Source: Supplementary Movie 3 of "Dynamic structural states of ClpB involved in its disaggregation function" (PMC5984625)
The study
The authors use high-speed atomic force microscopy (HS-AFM) to image single oligomers of Thermus thermophilus ClpB, an ATP-driven AAA+ machine known to form six-subunit rings with a central pore. They vary the nucleotide and compare mutants. These are purified proteins on a surface; there are no cells.

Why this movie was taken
It is one of a series at different ATP concentrations (10 µM, 100 µM, 500 µM, 2 mM, 3 mM); this one is at 500 µM. The protein is ΔN-TClpB, lacking the N-terminal domain and treated as wild type. By the general protocol, it was preincubated with 2 mM ATP at 55 °C for 1 min, placed on bare mica and imaged at 25 °C, with the AAA2 side mostly facing the mica. There is no fluorescent marker: colour shows height, brighter being higher. Single panel after a title card. 0.1 s per frame, labelled real time; the printed clock reads 20.9 s at the end. Spatial scale and height range are not given for this movie.

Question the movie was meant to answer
How do the shape and surface height of a ClpB oligomer behave over time at this ATP concentration?

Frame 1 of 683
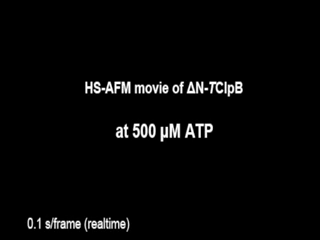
ClpB rescues aggregated proteins in bacteria. From other work, each subunit carries an N-terminal domain, two ATPase modules (AAA1 and AAA2) and a coiled-coil middle domain through which the DnaK chaperone system regulates it. Six subunits assemble into a two-tiered ring, helped by nucleotide bound at the subunit interfaces. ATP binding and hydrolysis move pore loops that grip a polypeptide and pull it through the central channel, so neighbouring subunits need not sit at the same height or share the same nucleotide state.

Here the Thermus protein lacks its N-terminal domain, and AAA2 mostly faces the mica, so the tip should mainly feel the AAA1 face. No substrate or DnaK is mentioned, so any motion would probably reflect the ATPase cycle of the ring itself, plus thermal motion and contact with mica or tip. At 500 µM, in the middle of the ATP series, the question is whether an oligomer holds one shape or switches between forms, and how its surface height varies. At 25 °C this thermophilic enzyme probably cycles well below its natural rate.

The opening frame is only the title card, confirming ΔN-TClpB, 500 µM ATP and 0.1 s sampling; no oligomer is visible, so its starting conformation is still unknown.

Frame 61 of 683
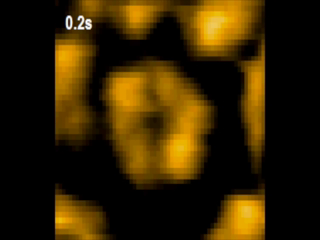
The ΔN-ClpB oligomer at the centre stays assembled as a ring around a low central pore, but its subunits do not hold one height. At 0 s the upper-left part of the rim and the end of the ring furthest below the pore stand highest. By 0.2 s the tallest point is on the lower-right rim, while the upper-left stays high and a shallow groove runs from the pore toward that lower end. The ring is slightly elongated, about 14 by 18 nm by the scale bar, which fits one hexamer broadened by the tip.

The uneven rim suggests that AAA1 modules tilt or rise independently, as expected if neighbours are in different nucleotide states. The groove may be a seam where two groups of subunits have shifted apart, but individual subunits cannot be counted. Two images 0.2 s apart cannot tell an ATP-driven step from thermal motion or tip contact, nor show that the change lasts. Other oligomers crowd the ring and could limit its movement on the mica.

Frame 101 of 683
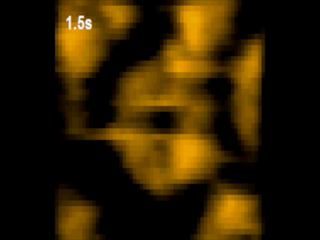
The ClpB ring stays closed around its pore while its height pattern changes. Until 1 s, two opposite sectors stand high, upper-left and lower-right, with lower subunits between them. At 1.1 s, within one 0.1 s scan, the upper-left sector has dropped, leaving a rounder ring with one main peak. The lower-right sector stays high apart from brief lapses at 0.3 s and, with the rim nearly even, at 1.4 s, so the subunits do not rise and fall together.

Two opposed peaks would fit a ring built from two staggered half-spirals, a form described from high-speed AFM of this protein as a dimer of trimers with two opposite seams (PMC8376356); one peak would fit a single spiral or a tilted ring. ATP binding or hydrolysis at some interfaces could drive the change, but one transition cannot show it. The groove seen at 0.2 s does not persist as a fixed seam; the pore is a slot at 0.4 s and rounder later.

From 0.8 s the ring's right flank approaches or touches its neighbour. At 1.5 s abrupt breaks between scan lines suggest molecules moved or were pushed by the tip mid-scan, so that frame's distorted outline is weak evidence for a new conformation.

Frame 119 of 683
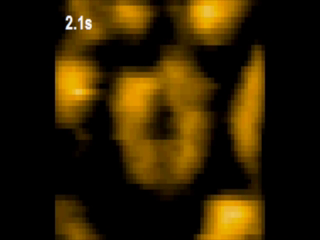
The ClpB ring swaps its high side. Its lower-right sector remains the peak until 1.7 s, then drops by 1.8 s as the opposite, upper-left sector rises, and that new pattern holds to 2.1 s. The swap takes no more than about one 0.1 s frame but lasts at least four, so it looks like a switch between states rather than flicker. The upper-left sector was also high until 1 s, so its rise and fall is reversible.

Such a seesaw could come from ATP binding or hydrolysis moving the raised AAA1 modules to the other side of a spiral, or from the whole ring tipping on the mica. A rapid turn of the ring is also possible. The trigger is uncertain because a tip-disturbed scan line crosses the ring at 1.7 s and the neighbour to its left changes position in the same step. The closed outline returns at 1.6 s, supporting the view that the distortion at 1.5 s was a scanning disturbance.

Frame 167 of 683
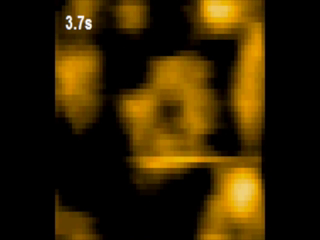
The ClpB ring holds its one-sided form: the upper-left sector stays highest until 3.6 s, so this state lasts about 1.8 s from its start at 1.8 s, with one lapse at 2.8 s when the rim is nearly even for a single scan before the same sector rises again. The dwell far outlasts the roughly 0.1 s swap that produced it, supporting a switch followed by a long, briefly interrupted wait. The wait may be for ATP binding, hydrolysis or product release, but height alone cannot say which. The dark gap across the peak at 3.2 s spans only a few scan lines, so it is not counted as a fall, and a streak shared with the left neighbour at 3.5 s is not counted as a rise.

By 3.7 s that sector has dropped and the rim is more even, with a modest peak now directly left of the pore. The opposite sector does not clearly rise, so this is not another simple seesaw; height may have passed to an adjacent subunit, or the ring may have turned. A disrupted scan at its lower end limits confidence. The left neighbour shrinks and reappears while the ring mostly keeps its peak, weakening the idea that this neighbour sets the ring's state.

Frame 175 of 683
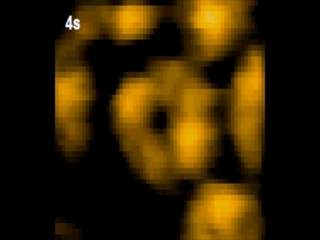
The ClpB ring leaves its one-sided form and returns to the two-peaked form it had until 1 s. Its left sector rises again at 3.8 s beside a slot-like pore, so the fall at 3.7 s was brief, and lasting transfer of height to an adjacent subunit now looks less likely. By 3.9 s the lower-right sector has risen sharply while the left is lower and the pore rounder. At 4 s the left side is high again and both opposite sectors stand above the rim between them.

A rigid ring tipping on the mica would lower one side as it raised the other, so tipping alone does not explain two raised sectors. Local AAA1 movements fit better, probably with different nucleotide states around the ring. Three patterns in about 0.3 s, after the earlier long dwell, suggest irregular switching, but thermal motion or contact with the tip or shifting neighbours could contribute.

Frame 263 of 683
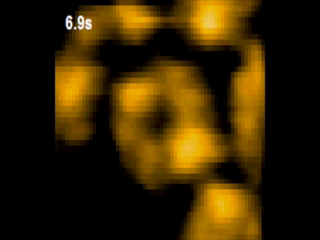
The ClpB ring settles into its two-peaked form after the quick changes near 3.9 s. The upper-left and lower-right sectors stand above the rim between them in almost every scan from 4 to 6.9 s, around a pore that never closes. The main exception is 6.3 s, when the upper-left sector sinks for one scan and returns, while streaks across the ring at 5.1 and 6.7 s are scanning disturbances. This is another long dwell, supporting bursts of switching between longer-lived states.

The balance within this form still shifts: the two sectors are similar at first, and the lower-right is the clear maximum most of the time from 5.8 s, while the upper-left remains raised. Local AAA1 movement could do this, although tip contact also affects apparent height.

Both peaks stay in nearly the same places, so a raised state stepping steadily around the ring is not seen. Those subunits may be held by their nucleotide state, or by fixed asymmetry in the ring or its mica contact. The left neighbour is disrupted at 5.4 s and touches the ring at 5.5 s without ending the two-peaked form, again arguing against neighbours dictating it.

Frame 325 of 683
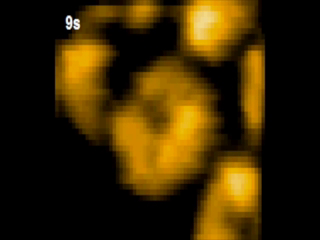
The ClpB ring ends its two-peaked dwell by lowering one sector. Both opposed sectors stay high until 8.2 s, so that form has lasted about 4.2 s; at 8.3 s, within one scan, the upper-left sector has sunk into the rim, while the lower-right remains the only peak through 8.7 s. The same change occurred near 1 s, so the ring revisits a form it held before. The lower-right does not clearly rise as its partner falls, which again favours local AAA1 movement, probably after a nucleotide change at nearby interfaces, over rigid tipping.

At 8.8 s the left neighbour runs into the ring's upper-left side and the outline is sheared. By 9 s the upper-left rim is notched, and two long ridges flank a groove running from a shallower pore toward the lower end. The groove recalls the one at 0.2 s, so groups of subunits may have shifted apart along a recurring seam. However, the notch appears just where and when the left neighbour collides, so crowding or tip disturbance could also have caused this distortion.

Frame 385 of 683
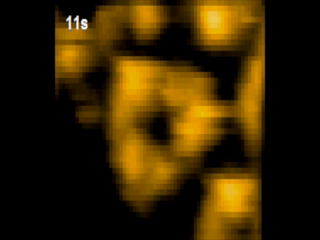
The ClpB ring recovers from its distorted form, shifts height clockwise to its left side and finally widens. The upper-left rim stays low in most scans to 9.8 s, about 0.9 s in all, so a single disturbed scan does not explain the notch. From 9.6 to 10 s the peak moves from the lower-right to the lower end as the rim closes around a clear pore, so whatever subunit displacement produced the notch was reversible.

By 10.2 s the upper-left sector has risen sharply, by 10.3 s the lower-left is also high, and the former lower-right peak has sunk. The left side stays dominant to 10.8 s, although the upper-left peak sinks for one scan at 10.7 s. AAA1 modules may have passed the raised position to adjacent subunits, or the ring may have turned; the upper neighbour touched the ring at 10 s and may have pushed it.

At 11 s the right sector is high again, the pore is deeper and the outline is wider and angular. Loosened subunit interfaces, perhaps after a nucleotide change, could open the ring this way; so could pulling or tip drag, since its right sector now meets the right neighbour.

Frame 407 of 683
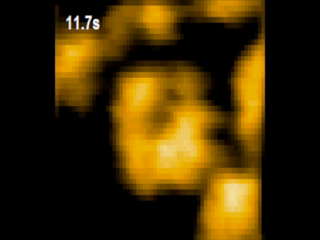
The ClpB ring tightens again and returns to a two-peaked form. By 11.1 s the wide, angular outline has become compact and the pore shallower, so the widening at 11 s was a transient distortion rather than a lasting weakening of subunit interfaces. A faint bridge to the right neighbour reappears at 11.5 and 11.6 s without reopening the ring, so contact alone probably does not open it.

The upper-left and lower-right sectors then stand above the upper-right rim through 11.7 s, apart from a broken scan at 11.2 s when the upper neighbour pressed close. This resembles the 4–8.2 s arrangement, but the lower-right height is now spread in a broad ridge reaching the lower rim and the upper-right rim is much lower. The ring therefore revisits a preferred pattern of raised AAA1 modules, perhaps set by nucleotide state or mica contact, without copying it exactly.

At 11.7 s the lower-right becomes the clear maximum, and a small second hollow shows in the already low upper-right rim. Neighbours also read higher, so part of that rise may be a shift in the image's height baseline; the uneven rim is firmer evidence of local subunit differences.

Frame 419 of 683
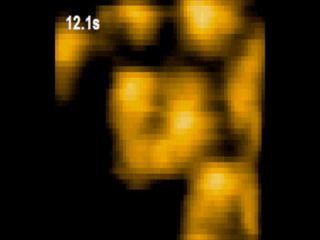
The ClpB ring keeps two opposed sectors raised but changes the balance between them. The lower-right maximum at 11.7 s falls by 11.8 s, leaving the upper-left sector highest through 12 s. The brief lower-right rise was partly a baseline shift, since the neighbour beyond it also reads lower afterwards, but the upper-left barely changes, so some of the drop is probably local AAA1 movement.

The small upper-right hollow is gone by 11.8 s, so it was not a lasting loss of a subunit, but that part of the rim stays lower than the rest through 12 s. One or two AAA1 modules there probably sit low for longer than the neighbouring changes last, or a seam lies there. The pore lengthens into a slot, then is rounder by 12 s.

At 12.1 s a compact peak rises directly right of the pore, the upper-right rim rises with it, and the lower rim stays low. Because the upper-left peak keeps its place, a turn of the whole ring explains this poorly; height may have concentrated on one AAA1 module of the raised group, perhaps after a nucleotide change. The upper-right neighbour has moved close and could also contribute, and one image cannot show whether the new peak lasts.

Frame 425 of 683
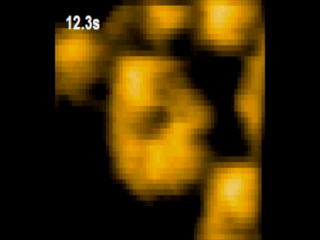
The ClpB ring passes height along one side while the opposite side stays raised. The compact peak right of the pore at 12.1 s becomes a ridge running toward the lower rim at 12.2 s, and by 12.3 s the right sector has sunk while the rim below the pore stands higher. The upper-left sector keeps its peak, so a turn of the whole ring again explains this poorly. Neighbouring AAA1 modules probably exchanged raised positions, perhaps after a nucleotide change at their interface, but one such shift does not show sequential firing around the ring.

The ridge is still high at 12.2 s, after a gap has opened to the upper-right neighbour, so contact with it probably did not create the peak noted at 12.1 s. The upper-right rim sinks and the pore widens into an oblique slot by 12.3 s, suggesting local subunit displacement within a ring that stays closed. The slanted outline at 12.2 s may be partly drift during the scan.

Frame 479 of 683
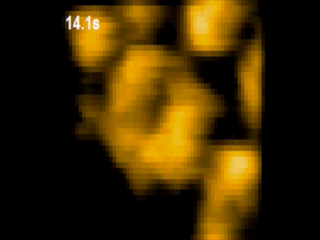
The ClpB ring keeps its two-peaked form while its upper-left sector flickers strongly in height. From 12.3 to 13.7 s that sector is usually the peak and the lower-right to lower rim is the second ridge, while the upper-right rim stays low. The upper-left spikes for one scan at 13.5 s, falls back by 13.6 s, is low at 13.8 s, then reaches its greatest height at 13.9 and 14 s before dropping at 14.1 s. The opposite ridge hardly changes in exchange, so rigid tipping explains these jumps poorly.

Contact explains them better than elsewhere in the movie. The peak reaches toward the left neighbour at 13.2 s, that neighbour's scan is disrupted at 13.8 s, and at 13.9–14 s the two are bridged just as the sector is tallest. The neighbour may have pulled on or ridden over the edge of the ring, so only part of this rise and fall can be credited to AAA1 movement after a nucleotide change.

By 14.1 s two ridges flank an elongated pore and the lower-right one is highest. This resembles the form at 9 s, though without the notched rim, which modestly supports a recurring seam between two groups of subunits in a ring that stays closed.

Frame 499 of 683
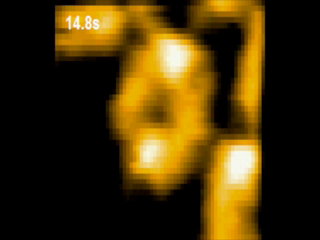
The ClpB ring moves its high point to a new sector and opens on its left side, then closes. From 14.1 to 14.2 s the peak passes from the lower-right to the lower-left rim, where it stays through 14.8 s. The lower-right neighbour and the rest of the rim brighten from 14.4 s, so a baseline shift adds to this peak's height, but not to its change of place. Adjacent AAA1 modules probably exchanged raised positions, perhaps after a nucleotide change, though a turn of the ring is possible.

The left rim is already low at 14.2 s and missing beside the pore at 14.3 s, leaving a C-shaped ring, and by 14.4 s it is whole. Because the gap appears in two successive scans as the peak moves, a subunit interface probably parted and resealed, and the rearrangement may have passed through this open form. The abrupt scan-line edge and the unstable left neighbour leave tip or contact forces possible.

At 14.8 s a second, very high peak appears at the top of the ring just as the upper-right neighbour shrinks away, so that molecule may have contributed to it. The lower-left peak weakens the earlier idea that fixed asymmetry keeps the same upper-left and lower-right subunits raised.

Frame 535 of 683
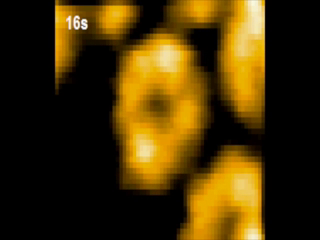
The ClpB ring settles into a two-peaked form on a new axis. Its top and lower-left sectors stay highest in nearly every scan from 14.8 to 16 s, whereas earlier two-peaked dwells had upper-left and lower-right peaks. The top peak persists while the right-hand gap stays open and the upper neighbour draws away, so it probably belongs to the ring rather than to a molecule resting on it. Its extreme height at 14.8 s was partly baseline, since the lower-right neighbour also fades afterwards.

Both peaks have shifted clockwise by about 65–80°, roughly one subunit. The raised AAA1 state may have passed to adjacent subunits, perhaps after nucleotide exchange or hydrolysis, or the ring may have turned on the mica; identical subunits make these hard to tell apart.

At 15.1 s the lower-left part of the rim drops almost to the mica for one scan, leaving an open C, and by 15.2 s the ring is whole with its lower-left peak restored. A subunit interface may have parted and resealed, although one scan could also reflect the tip displacing that side. At 15.8 s the pore stretches into an oblique slot, but by 16 s it is round again. The two-peaked form thus returns after brief disruption.

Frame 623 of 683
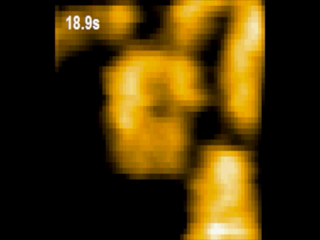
The ClpB ring keeps returning to its top and lower-left two-peaked form, then leaves it. At 16.4 s the top sector has sunk while the lower-left peak lengthens into a ridge, and at 16.5 s the whole rim is nearly even, but both peaks are back by 16.6 s and persist to 18.7 s. This form therefore lasts about 3.9 s from 14.8 s, interrupted only briefly. One raised group can drop before the other and both can recover within 0.2 s, so local AAA1 movement, probably tied to nucleotide state, fits better than a turn of the whole ring.

The lower-right neighbour becomes very high at 18.3–18.7 s and touches the ring at 18.3 s without ending this form. At 18.8 s both peaks fade in a slanted outline, and by 18.9 s they are gone, the left rim is highest, and the lower half is low and flat in a shorter, squarer outline. Subunits may have rearranged, but the right flank steps inward abruptly between scan lines, so the ring may also have slipped or been dragged mid-scan. Whether this form lasts is still open.

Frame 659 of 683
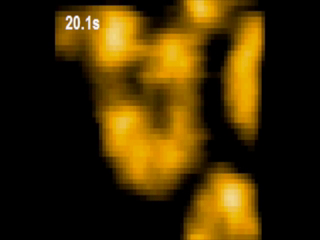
The ClpB ring passes through a left-high form and then loosens along its upper-left side. The left rim stays highest from 18.9 to 19.3 s, so the form is more than one slipped scan, although it lasted well under a second compared with the earlier dwells. At 19.4 s the rim is more even, and at 19.5 s a peak stands right of the pore, in keeping with AAA1 modules on opposite sides exchanging raised positions.

By 19.7 s the ring evens out and stretches at the top. At 19.8 s its upper-left rim sinks abruptly while the left edge of the lower half rises, and by 20 s the gap is deep. At 20.1 s a compact top lobe is set apart from a U-shaped lower half, joined to it mainly by a lower right flank. The opening has now lasted at least four scans, too long for one disturbed image. Some height remains in the gap, so subunits may have tilted down or spread at weakened interfaces rather than left; nucleotide loss or turnover could do this. The top now bridges to the upper-left neighbour, so pulling or tip drag is also plausible, and it is not yet clear whether the ring will reclose.

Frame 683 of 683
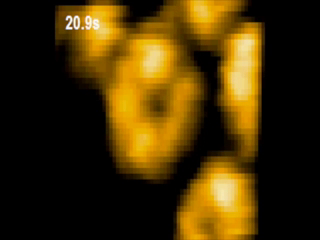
The ClpB ring recloses and returns toward its top and lower-left two-peaked form. The upper-left gap deepens at 20.2 s and is deepest, almost as low as the mica, at 20.3 s. The top lobe has separated from the upper-left neighbour at 20.2 s yet the gap remains, so steady contact is not needed to hold the ring open, although the two touch again at 20.3 s. A low rim spans the gap by 20.4 s, and by 20.5 s the ring is whole around a clear pore, after about 0.7 s open. Subunits at a weakened interface probably moved aside and re-engaged; loss and replacement from solution seems less likely in so short a time, but tip disturbance remains possible.

The top peak then drops at 20.6–20.7 s and is high again by 20.9 s while the left side stays raised, again favouring local AAA1 movement over rigid tipping.

Over 20.9 s, this oligomer at 500 µM ATP switches irregularly among recurring height patterns, with dwells from tenths of a second to about 4 s and brief, reversible openings. ATP turnover is a plausible driver, but only comparison with other ATP concentrations and mutants could show it.

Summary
ClpB subunits form a ring whose ATPase modules are known from other work to pull polypeptides through a central pore. No substrate is mentioned here, so the ring was probably moving through its own ATPase cycle, with thermal, tip and surface effects added. The oligomer mostly stayed closed around a low pore, but its subunits rarely stood at one height. Two opposed sectors, upper-left and lower-right, were high until 1 s. The high side swapped from lower-right to upper-left within about 0.1 s near 1.8 s, and the new form lasted until 3.6 s with one lapse at 2.8 s. The two-peaked form returned by 4 s and lasted to 8.2 s. The upper-left rim was notched from about 8.9 to 9.8 s after the left neighbour ran into it, and a broader two-peaked form followed from 11.1 to 14 s. The left side opened at 14.2–14.3 s, and from 14.8 to 18.7 s the two peaks lay on a new axis, top and lower-left, broken by a one-scan opening at 15.1 s and an even rim at 16.5 s. A left-high form held from 18.9 to 19.3 s. The upper-left side opened at 19.8 s, and the ring was whole again by 20.5 s.

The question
The movie answers partly. At 500 µM ATP this oligomer keeps neither one shape nor one height. It switches irregularly among one-peaked, two-peaked, more even and briefly open forms, with dwells from tenths of a second to about 4 s. Frame 167 (3.7 s) shows a low, fairly even rim, frame 407 (11.7 s) a dominant lower-right sector, frame 499 (14.8 s) opposed peaks on the new axis, and frame 683 (20.9 s) a return toward that form after reclosure. The two-peaked form matches the half-spiral, or dimer of trimers, described for this protein (PMC8376356). Ring and neighbours both read higher after about 14 s, so slow changes in absolute height cannot be trusted; differences around the rim are firmer. Disturbed scans and crowding also limit the reading. In the paper's other movies, one ring at 100 µM kept a two-peaked pattern from about 4 to 30 s, while rings at 1 and 2 mM (by their title cards) changed faster and opened for a second or more. The correlation of the rim's height pattern with itself 4 s later was 0.56 at 10 µM, 0.74 at 100 µM, 0.19 here, and 0.09 and 0.29 at 1 and 2 mM. That fits switching that speeds up with ATP, but one ring per concentration cannot establish it or prove that hydrolysis drives it.

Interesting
The two-peaked axis shifted clockwise by about 65–80°, roughly one subunit, between 14.0 and 14.8 s, as the left side opened and resealed. Raised AAA1 states may pass to adjacent subunits through a brief opening, without steady stepping, or the ring may have turned. I am fairly sure of the shift and unsure of its cause. Tagging one subunit with a visible bulky domain would separate these.

The ring opened and resealed at 14.2–14.4, 15.1 and 19.8–20.5 s. A weakened interface could let subunits move aside, perhaps to admit a polypeptide loop or exchange a subunit; the paper's subunit-shuffling movie shows a ring breaking open and rejoining with a neighbouring fragment. I am fairly sure of the gaps, least so at 15.1 s, but tip or neighbour forces could cause them. Lower tip force, sparser molecules and a hydrolysis-deficient mutant would test this.

A groove or pair of ridges recurred at 0.2, 9 and 14.1 s, hinting that subunits move as two groups along a preferred seam. Confidence is low, since individual subunits are unresolved. Averaging many isolated rings, then crosslinking chosen interfaces, would test it.

